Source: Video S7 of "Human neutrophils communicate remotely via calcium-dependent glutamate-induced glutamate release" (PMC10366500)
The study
The authors use patch-clamp, calcium imaging and glutamate imaging on freshly isolated human neutrophils, lightly attached to coverslips (semi-suspended), to test whether they signal to each other through glutamate and NMDA receptors.

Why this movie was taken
One neutrophil is stimulated while extracellular glutamate is imaged around a group of cells, with the NMDA receptor blocker CPP (10 µM) present. In this assay stimulation is a light touch with a micropipette tip. Glutamate dehydrogenase and NAD in the zero-Mg2+ bath produce NADH, fluorescent under UV, where glutamate is present. The caption says "Fluo-4", but the movie is described as glutamate-dependent fluorescence, so NADH is probably shown. Single wide-field view, false colour for intensity; the methods subtract the pre-stimulus image throughout. A red dot marks stimulus onset at the stimulated cell. Printed clock: 0 to 87360 ms, about 420 ms per frame. No scale bar seen.

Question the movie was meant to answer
With NMDA receptors blocked, does the glutamate-dependent signal change after one cell is stimulated, and if so where and when?

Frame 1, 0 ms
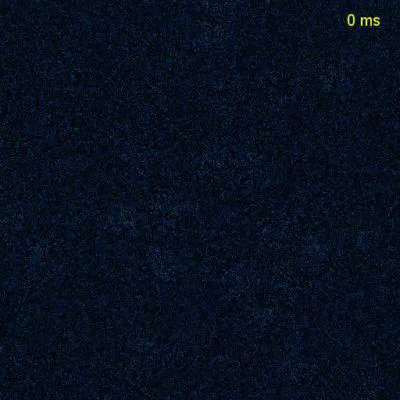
The neutrophils are at rest before stimulation, and no cell is yet adding detectable glutamate to the bath: the NADH signal is flat noise with no halo around any cell, and no stimulus mark has appeared. Because the pre-stimulus image is subtracted, this darkness means no change from baseline. It does not mean zero glutamate, and it hides the lightly attached cells themselves, so the faint patches cannot be assigned to cells.

Glutamate is sensed outside the cells. Glutamate dehydrogenase oxidises it to 2-oxoglutarate and reduces NAD to NADH, which fluoresces under UV. NADH persists and diffuses, so the signal partly accumulates and would lag and blur a brief release.

The study's title proposes a relay: a stimulated neutrophil releases glutamate, which prompts calcium-dependent release from others. NMDA receptors are the suspected link, since they open on binding glutamate and co-agonist and admit calcium; the zero-Mg2+ bath removes their voltage-dependent pore block. CPP competes with glutamate for its binding site, so it should interrupt reception at neighbours. The touched cell's first release could survive if it needs no NMDA receptors, but would shrink if the cell's own receptors amplify it. The experiment is about to test this by touching one cell.

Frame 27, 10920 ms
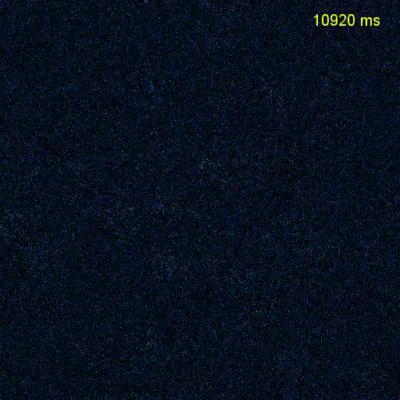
The neutrophils remain unstimulated and add no detectable glutamate to the bath over these 11 s. The NADH signal only flickers around its baseline, with no halo growing or spreading from any point, and no stimulus mark has appeared. Because NADH made outside the cells would persist locally before diffusing away, steady release strong enough to detect should have built up by now. Spontaneous release is therefore absent, or too small or too brief to rise above the noise.

A few faint patches recur in roughly the same places without strengthening. They may be cells whose own NADH makes them slightly brighter, leaving extra noise after subtraction, but the frames cannot confirm this.

This quiet says nothing yet about CPP's effect, since no cell has been marked as touched. It does provide a stable baseline, against which a later rise tied to the touch would be easier to recognise.

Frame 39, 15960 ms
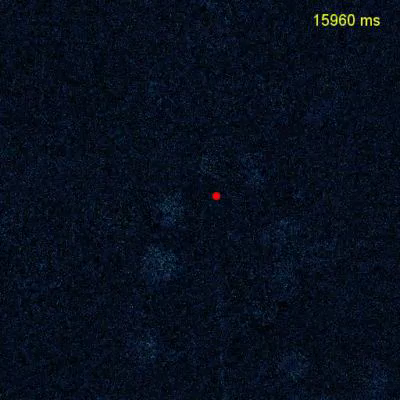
Several neutrophils brighten weakly, but the timing and place do not fit a glutamate relay started by touch. Cell-sized discs emerge from the noise from about 13.0–14.3 s, whereas the stimulus mark first appears at 15.1 s. They keep growing at a similar pace across the mark, the brightest nearly tripling between 13.4 and 16.0 s, and no clear rise develops at the marked cell. The discs coincide with some of the recurring faint patches, strengthening the idea that those were cells. The baseline is therefore less stable than I suggested.

A faint straight line pointing at the marked cell appears over the same seconds, probably the pipette shaft arriving. The discs are compact and scattered, with no front spreading from the mark, and at least two other cell sites dim slightly, which added NADH could not cause. The signal is probably largely the cells' own NAD(P)H, which fluoresces in resting and activated neutrophils (PMC12367685), changed by focus or illumination as the pipette approached. Weak release before the marked onset, or a late mark, remains possible. So far, with CPP present, no detectable glutamate wave has followed the touch, but only about 1 s has passed.

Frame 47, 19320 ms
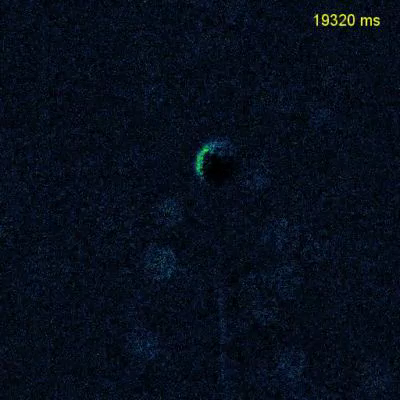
The touched neutrophil is now responding locally, but the pattern looks more like mechanical displacement than glutamate release. A bright crescent appears on one side of the cell beside the stimulus mark by 16.4 s and strengthens steadily to 19.3 s, while the adjoining area falls below baseline and the dark patch enlarges. In a baseline-subtracted image, a cell pushed by the pipette brightens where it arrives and darkens where it left. The dark patch seems to fill much of the cell's interior, so tilting, defocus, pipette shadow or loss of intracellular NAD(P)H may also contribute.

One-sided release could add to the crescent, but bath NADH should diffuse well beyond the cell in 3 s, and the crescent's edge stays tight with no expanding halo.

The neighbours' discs strengthen modestly, peak at about 18 s and then level off or slip back. This continues a rise that began before the mark and tracks the strengthening image of the pipette shaft, so it is probably optical, although a small glutamate component cannot be excluded. No clear relay is visible about 4 s after the mark, consistent with CPP blocking reception, though a weak initial release would look the same.

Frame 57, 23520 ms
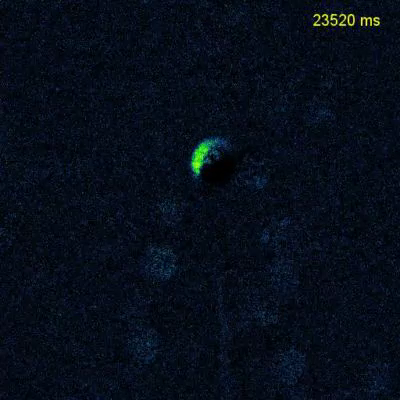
The touched neutrophil keeps shifting or deforming away from its original position, while its neighbours stay quiet. Over 4 s the crescent brightens and nearly doubles in thickness, its outer edge moves outward by about a tenth of a cell width, and patchy signal fills the nearby part of the dark interior. The area of loss grows on the opposite side and, from about 21–24 s, begins to extend beyond the cell as a short dark streak. This paired gain and loss strengthens the displacement reading and weakens uniform loss of intracellular NAD(P)H across the cell.

The change is gradual while the line that is probably the pipette shaft stays almost in place. The cell may be yielding slowly under a steady load, or changing shape or starting to crawl after contact. If it is about 10 µm wide, its edge moves at a few tenths of a micrometre per second, a plausible crawling speed. Local glutamate release could still contribute, but no spreading NADH halo supports it.

About 8 s after the mark, the neighbours' weak discs have not strengthened further. With CPP present, no relay is visible, though without a clear initial release its block remains unproven.

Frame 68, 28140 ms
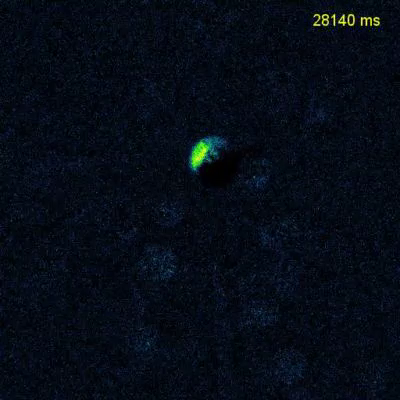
The touched neutrophil keeps shifting or deforming, still without a sign that it is spreading glutamate into the bath. Over 4.6 s the bright crescent becomes shorter, slightly thicker and more intense as its lower end withdraws and signal fills inward, while its outer edge barely advances. Bath NADH should have smoothed and spread instead. Cell material, with its own NAD(P)H, is probably gathering on that side, through pushing, rolling or active contraction. Local release could still add to the intensity.

The signal loss now extends further beyond the cell, its tapering dark streak growing to more than half a cell width by about 28 s. Metabolic loss inside the cell cannot explain it. The streak points away from the line of the probable pipette shaft, which reaches the cell from another side, so the shaft itself is an unlikely cause. A withdrawn cell process that had contributed to the baseline, or optical shading from the deformed cell, is possible, but the frames do not decide.

Most neighbours' weak discs stay steady or fade slightly 13 s after the mark. No relay appears with CPP present, but the initial release it would have to block is still not demonstrated.

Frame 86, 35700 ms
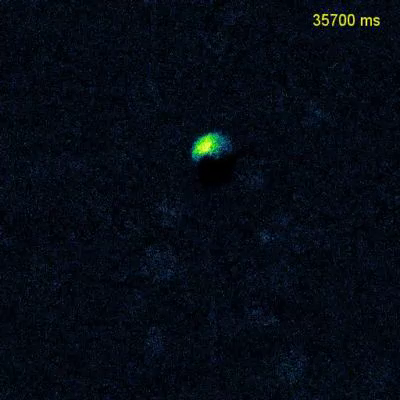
The touched neutrophil continues to shift, and its direction of displacement now turns, which fits a cell being rolled or pivoted by the pipette better than one leaking glutamate. Over 7.6 s its bright crescent thickens into a rounded cap and swings gradually around the cell to the side facing away from most neighbours, as the crescent's original lower end fades. The signal loss gathers into a patch opposite. From about 31 s the line that is probably the pipette shaft slides sideways by about a quarter of a cell width while the cap swings, so a changing load is a likely cause. Active actin reorganisation could still contribute. Diffusing bath NADH should not move around a cell while keeping a sharp edge, so the cap is probably mostly the displaced cell body with its own NAD(P)H, though local release cannot be excluded.

The tapering dark streak wavers and is shorter by the end, turning with the cap, so it seems tied to the cell's deformation.

About 21 s after the mark, neighbours' discs remain faint and show no sustained rise. With CPP present, still no relay appears, but no initial release is demonstrated either.

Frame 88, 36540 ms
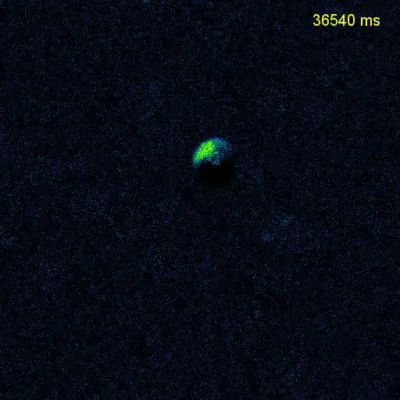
The touched neutrophil abruptly recoils part of the way back toward its original position, probably because the pipette has eased off. In 0.84 s its bright cap thins and loses about a third of its peak brightness, its outer edge retreats by about a sixth of the cell's width, and the dark streak beside it disappears. Most of the retreat occurs within one 0.42 s step. If the cell is about 10 µm wide, that is a few micrometres per second, far too fast for crawling and more like elastic recoil of a cell held under load. The image of the probable pipette shaft also changes, from one line toward two fainter ones, as if the shaft had been lifted out of focus but not taken away.

Most neighbours' weak discs vanish together over the same interval, and two sites fall below baseline, leaving only traces of signal to one side. Extracellular NADH could disperse this quickly if production stopped, but it could not take a cell below baseline, and scattered cells stopping together is less likely than a focus or illumination change ending as the pipette moved. This supports an optical origin for the discs. No glutamate halo or relay accompanies the recoil with CPP present.

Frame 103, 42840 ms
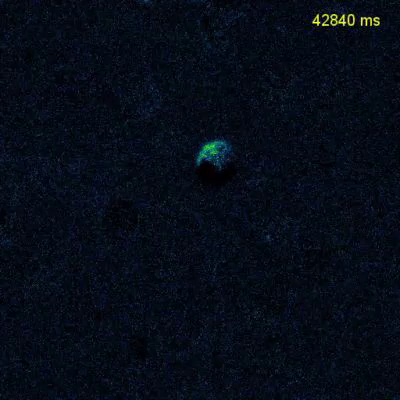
The touched neutrophil relaxes slowly after its quick recoil but does not return to its starting position. Over 6.3 s its cap loses about a quarter of its signal, mostly in the first 3–4 s, the flank on the crescent's original side retreats by about a tenth of a cell width, and weak signal extends into the dark interior. A fast recoil followed by slow creep would suit a viscoelastic cell, whose cortex springs back before its cytoplasm and adhesions rearrange. The remaining paired gain and loss suggests that it has rolled, re-adhered slightly off place or is still partly held. Photobleaching of intracellular NAD(P)H could add to the dimming.

From about 37 s many neighbours' sites dip below baseline and stay there, including several that had carried bright discs, while a few others stay slightly bright. Glutamate release could not produce negative signals. A common focus shift as the pipette lifted, with bleaching of the cells' own fluorescence, is more likely, and further supports an optical origin for the earlier discs. The probable shaft remains as two faint lines, so the pipette has not left the field. About 28 s after the mark, with CPP present, no halo or relay is visible.

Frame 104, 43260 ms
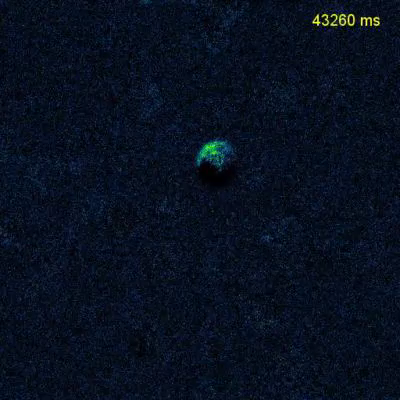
The touched neutrophil holds its position over this single 0.42 s step. Its cap brightens by about a tenth, but its outer edge and the boundary with the dark side stay put, so the slow relaxation has neither resumed nor reversed visibly.

The background rises abruptly and evenly across the whole field at the same time, back to about the level it had at the start, including far from any cell. Sites that look like cells gain a little more than the empty bath. Glutamate newly released by the touched cell should raise NADH most strongly just outside its membrane and fall off with distance. No such gradient appears, so a step in lamp output or exposure, which would scale everything that fluoresces, is far more likely than release. Any rise at a neighbour in this frame should therefore not be read as a response.

Measured against the raised background, the neighbours' dips remain, although they look weaker by eye because the whole field is brighter. That fits a lasting change of focus, position or bleaching at those cells. With CPP present, still no relay is visible.

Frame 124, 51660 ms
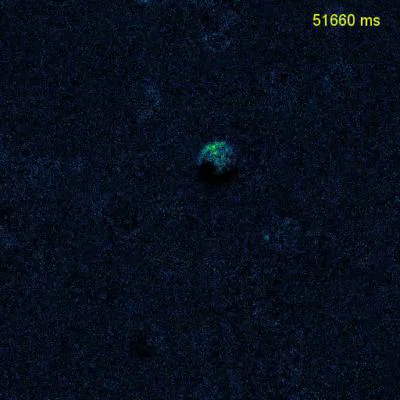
The touched neutrophil continues its slow relaxation but remains off its original position about 37 s after the mark. Over 8.4 s its cap loses intensity gradually, the flank on the crescent's original side draws in slightly, and weaker, grainy signal covers more of the interior, while the signal loss opposite persists. Slow cortical and adhesion rearrangement or a gentle roll would fit, with bleaching of its NAD(P)H probably adding to the dimming. Dispersing bath NADH should not leave such a sharp-edged remnant.

The whole-field rise persists and then sinks slowly and evenly, as expected of a lasting illumination step followed by bleaching, and not of glutamate spreading from a cell.

One neighbour now shows a faint disc with a small bright spot at its margin, clearer from about 44–46 s. A spot that stays this tight for seconds is unlikely to be glutamate spreading into the bath; a slight cell shift, ruffle, bleb or attached particle is more likely, though weak focal release cannot be excluded.

The other neighbours' dips stay in place. With CPP present, still no halo or relay is visible.

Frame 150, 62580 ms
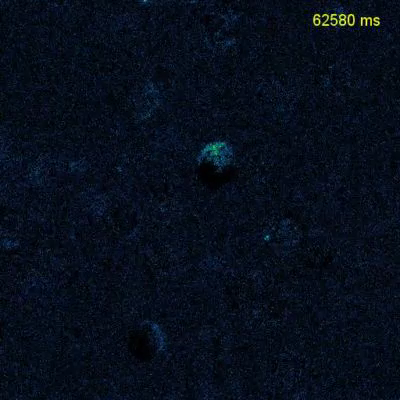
A neutrophil far from the touched cell is now moving or changing shape on its own, which could be mistaken for late glutamate release. It lies about five cell widths away. Its faint dip deepens, and from about 53–55 s a thin bright crescent grows along the opposite flank, becoming sharp-edged by 62.6 s. This paired gain and loss indicates a slowly shifting cell body with its own NAD(P)H, so movement now contributes to this cell's earlier dip. It is probably settling, rolling or beginning to polarise. The displacement points largely sideways to the direction of the touched cell, so there is no clear attraction to it.

A simple diffusing signal should reach nearer cells first, yet they show no comparable rise; a few patches on one side of the group gain only slightly. A late response by one receptive cell could break that order, so distance alone cannot exclude it. The neighbour's marginal spot stays tight but brightens by about half, more like a particle, bleb or local membrane feature than diffusing NADH.

The touched cell's cap dims by about a fifth, but its displaced outline barely changes. About 48 s after the mark, with CPP present, still no halo or relay is visible.

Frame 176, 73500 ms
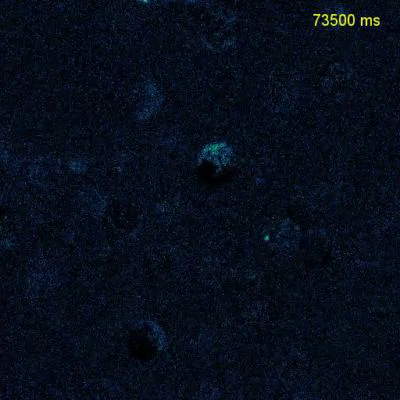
The touched neutrophil has nearly settled in its displaced position, while several untouched neutrophils shift slightly and independently. Over 11 s the touched cell's cap dims a little, but its outline and the opposing signal loss barely move. That fits a cell that has re-adhered or come to rest off place, with its NAD(P)H probably still bleaching.

The distant neutrophil keeps its paired gain and loss, but its crescent weakens along the flank after about 65 s and reaches further over the top. Its body is therefore turning or changing direction slightly, as in rolling or early polarisation. Another neighbour's faint patch resolves into a crescent.

Several patches on one side of the group, two to four cell widths from the touched cell, now brighten steadily while empty bath does not. No clear loss accompanies most of them, so simple displacement explains them less well. Cells or particles coming into focus are likely, but slow, weak glutamate release there cannot be excluded.

The marginal spot stays compact and brightens slightly, again more like a particle or membrane feature. About 58 s after the mark, with CPP present, no halo or outward sequence appears, but CPP's block remains unproven without a demonstrated first release.

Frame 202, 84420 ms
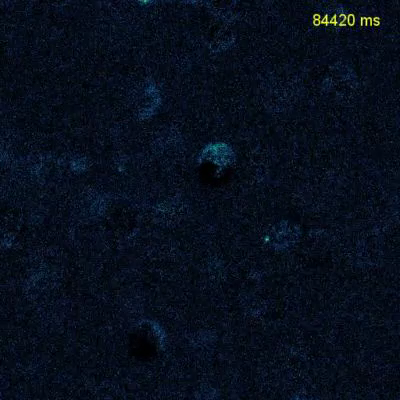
The touched neutrophil has essentially come to rest, and about 69 s after the mark no neutrophil shows a glutamate response that spreads. Over 11 s the touched cell keeps its outline and opposing signal loss, and its overall brightness no longer falls. That weakens my suggestion of continuing NAD(P)H bleaching. The earlier dimming may instead have come mostly from the cell relaxing or settling in focus. The distant neutrophil holds its paired gain and loss, so its slow turning has probably paused.

The patches on one side of the group continue to brighten while empty bath stays level, and a neighbour less than two cell widths from the touched cell now joins them. They are weak and keep to their own places. Slow settling into focus would do this; so would weak local NADH production, and this movie cannot separate the two. The marginal spot also gains about 40% without widening, as a particle or bleb might.

With CPP present, then, the touch is followed by lasting local displacement and no detectable spreading halo or strong relay. This is compatible with NMDA receptors being needed for detectable release or its amplification, but a weak stimulus or limited assay sensitivity would look similar. Comparison with the untreated control is needed.

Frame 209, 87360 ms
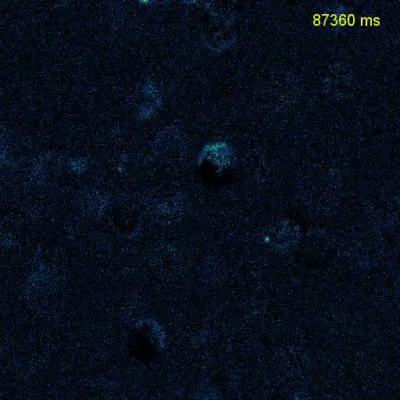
The neutrophils stay essentially at rest to the end of the recording, about 72 s after the mark, and none begins to spread glutamate into the bath. Over these 3 s the touched cell keeps its displaced outline and opposing signal loss, and changes within its cap are no larger than frame-to-frame flicker. The distant neutrophil also holds its paired gain and loss.

No new site appears. The dark area beside the neighbour with the marginal spot is one of the cell sites that fell below baseline when the touched cell recoiled, and it keeps the same depth; only noise changes its outline between frames. The weak patches on one side of the group stay bright, and 3 s is too short to tell whether they are still rising.

With CPP present, then, no strong late relay appears either. That fits NMDA receptors being needed for detectable release, but the displaced cell shows contact, not that the touch was strong enough to trigger release without the blocker.

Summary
In the proposed relay, a touched neutrophil releases glutamate, which opens NMDA receptors on other neutrophils; calcium entry then prompts further release. In other work, blocking these receptors reduced glutamate release from activated human neutrophils (PMC6796524). Glutamate dehydrogenase outside the cells reports glutamate as NADH, and CPP should block its reception. The neutrophils were quiet for about 13 s. Weak discs then grew at scattered cells, together with a line that is probably the pipette shaft, before the stimulus mark (15.1 s), and peaked at about 18 s.

The touched cell gained a sharp crescent from 16.4 s, paired with signal loss opposite. This thickened and swung around the cell until 35.7 s as the shaft slid sideways, partly recoiled by 36.5 s, then relaxed slowly without returning to its starting position. This looks mainly like a displaced cell carrying its own NAD(P)H. Most discs vanished with the recoil, and many sites fell below baseline, suggesting an optical effect of the pipette. The whole field stepped up evenly at 43.3 s, probably a lamp or exposure change. A distant neutrophil shifted from about 53 s, and several patches on one side brightened slowly to 84 s. No NADH halo spread through the bath by 87.4 s.

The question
The signal does change with CPP present, but mostly at the touched neutrophil: its crescent is strong at 23.5 s, partly recoiled at 36.5 s and still off place at 87.4 s. Its sharp edge and paired loss indicate displacement more than release, although local release could be hidden within it. Neighbours' weak discs precede the mark, and the late patches are weak and follow no clear outward order.

The untreated control (Video S6) helps. There the touched cell saturates the display about 1 s after its mark, and a neighbour about six cell widths away brightens from roughly 17 s after the mark until it saturates too. No neighbour does this with CPP, as blocked reception predicts. But control cells also show sharp edges, paired losses and no field-wide halo, so these features do not by themselves exclude release, and movement may contribute in both. The movie therefore answers the question partly: no strong relay for about 72 s after the mark, from one field each and with unmatched display scales, and no demonstrated first release.

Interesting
1. The touched neutrophil recoils in under 1 s around 36 s, then creeps for many seconds. This could reflect a viscoelastic cortex and slowly rearranging adhesions. I am fairly confident of the movement, less so of its cause. Measured micropipette loads, with and without actin inhibition, would test it.

2. The distant neutrophil begins shifting about 38 s after the mark, sideways to the touched cell. It may be polarising spontaneously, rolling, or responding late to an unseen signal. Movement is likely, but a link to touch is doubtful. Brightfield and actin imaging alongside untouched controls would test it.

3. Several patches two to four cell widths away brighten slowly from about 52–63 s while empty bath does not, and a compact spot beside one neighbour brightens more than twofold after 44 s. Settling into focus or an attached particle is most likely; weak glutamate release that escapes CPP is possible. My confidence in a cellular response is low. Imaging without glutamate dehydrogenase, and without touch, would separate these.

